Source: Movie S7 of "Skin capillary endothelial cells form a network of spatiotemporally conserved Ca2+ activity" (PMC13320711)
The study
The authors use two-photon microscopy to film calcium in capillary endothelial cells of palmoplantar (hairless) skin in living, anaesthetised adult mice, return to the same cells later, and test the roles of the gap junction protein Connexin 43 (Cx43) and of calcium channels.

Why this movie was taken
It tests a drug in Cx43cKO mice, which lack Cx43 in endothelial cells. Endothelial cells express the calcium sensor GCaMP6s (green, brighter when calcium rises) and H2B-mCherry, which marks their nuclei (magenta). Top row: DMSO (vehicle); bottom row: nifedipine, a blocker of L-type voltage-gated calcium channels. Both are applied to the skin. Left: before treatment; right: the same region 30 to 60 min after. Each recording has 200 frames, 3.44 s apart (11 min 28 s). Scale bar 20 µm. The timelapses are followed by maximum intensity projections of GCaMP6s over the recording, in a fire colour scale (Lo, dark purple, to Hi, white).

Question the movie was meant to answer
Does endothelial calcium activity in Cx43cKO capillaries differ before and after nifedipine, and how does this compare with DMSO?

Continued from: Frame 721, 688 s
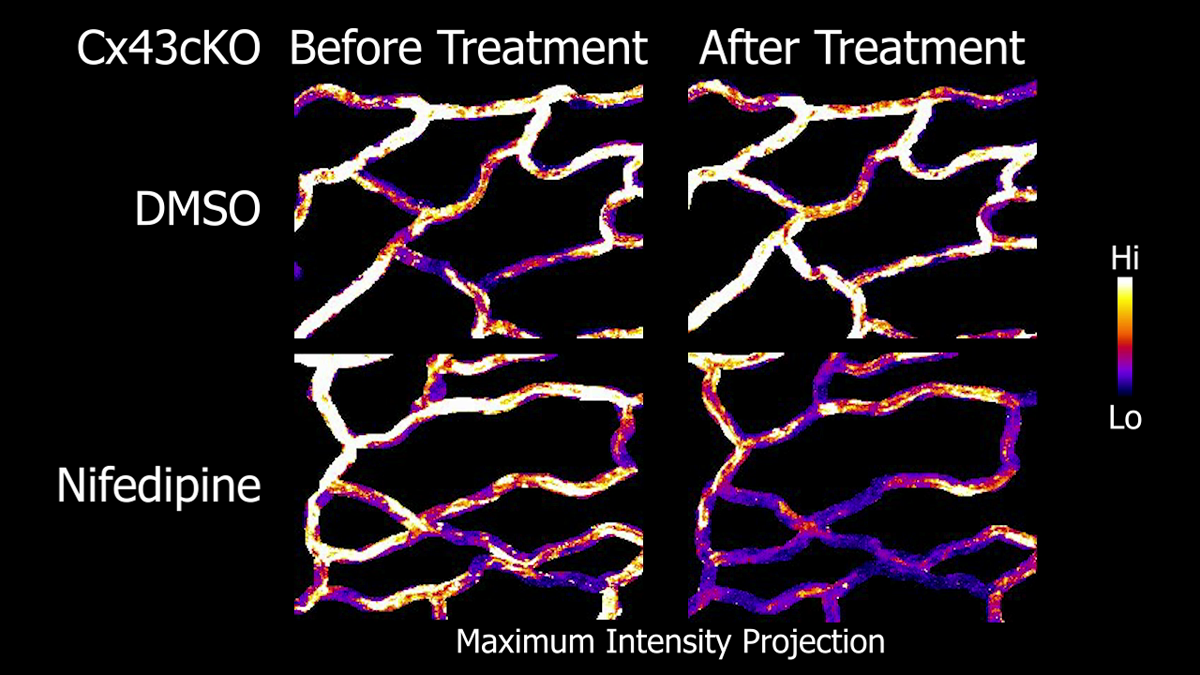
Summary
Skin capillaries are endothelial tubes whose cells raise cytosolic calcium through store release and entry, then pump it away. Here, cells lacking Cx43 stayed active in both DMSO recordings and before nifedipine, with long plateaus beside brief local events. After DMSO, the lower-left vessel stayed mostly high, while part of the lower connecting capillary fired at irregular intervals. The right-hand branch point lost its plateau by 9:13 as the upper-left diagonal rose abruptly. Before nifedipine, the right end of the upper horizontal vessel repeatedly lost and regained its plateau. These separate timings fit locally controlled release and clearance, though coupling through other connexins remains possible.

After nifedipine, most of the network stayed low from 0:00, but several cells still fired: the loop's upper arm at about 2:05, 4:35 and 6:50, the left-hand vessel around 3:30, 5:00, 7:00 and 9:50, a patch beside the loop junction from about 6:00 to 7:40 and again at 11:00, and the right end of the upper horizontal vessel at about 8:45. The frame stamped 11:24 repeats earlier frames, so its jumps are not events. The final projection records peaks, not new events.

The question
Partly. In this region, calcium activity is probably lower after nifedipine but not abolished: compare the paired recordings at 0:00, 3:57 and 9:13, and the final projections. GCaMP6s brightness falls by 39%, but nuclei dim by about a quarter to a third, and by about half in the left and lower vessels, so much of the apparent fall is optical. What remains is smaller. Relative to each site's own rest, 9 to 17% of the network rises clearly in each interval after the drug, against 14 to 24% before. Sites high for more than half the recording fall from 17% to about 8 to 12% once dimming is allowed for. After DMSO, activity remains strong, and nuclei as a whole barely dim. Its lower connecting capillary peaks higher, but nuclei there brighten too, so focus contributes. The fall is therefore probably related to nifedipine, though its size is uncertain.

The companion movie of control mice (Movie S6) shows no such fall after nifedipine, in either sensor brightness or the share of active sites. Saturated peaks limit comparison. This movie shows one region per treatment and no treatment onset. It cannot separate endothelial from mural or flow effects, and single regions in two movies cannot show whether Cx43 loss changes drug sensitivity.

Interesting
1. Nifedipine sensitivity may differ between cells. In the short lower-right branch GCaMP6s fell by 45% while nuclei dimmed by 13%, whereas the right end of the middle vessel stayed high in places. The stretch left of the lower crossing looks sensitive too, but its nuclei dimmed almost as much as its calcium signal. L-type dependence or local drug exposure may vary. Confidence: low to moderate. Test: track single cells through washout, normalise to a calcium-insensitive reporter, and delete endothelial Cav1.2.

2. Some active sites seem stable. Before and after DMSO, the lower-left vessel and the segment left of the upper-left branch point reach high peaks, despite changes elsewhere. Cell state or local flow could set this. Confidence: moderate for the pattern, low for the cause. Test: image over days while measuring flow and mural coverage.

3. A narrow strip after DMSO fired three times about 20 s apart around 4:14 to 5:00, unequally, but no steady rhythm appears over the whole recording. One cell may be emptying and refilling its stores irregularly. Confidence: moderate for repeated firing, low for the cause. Test: record faster with cell outlines, then block IP3 receptors or store-operated entry.

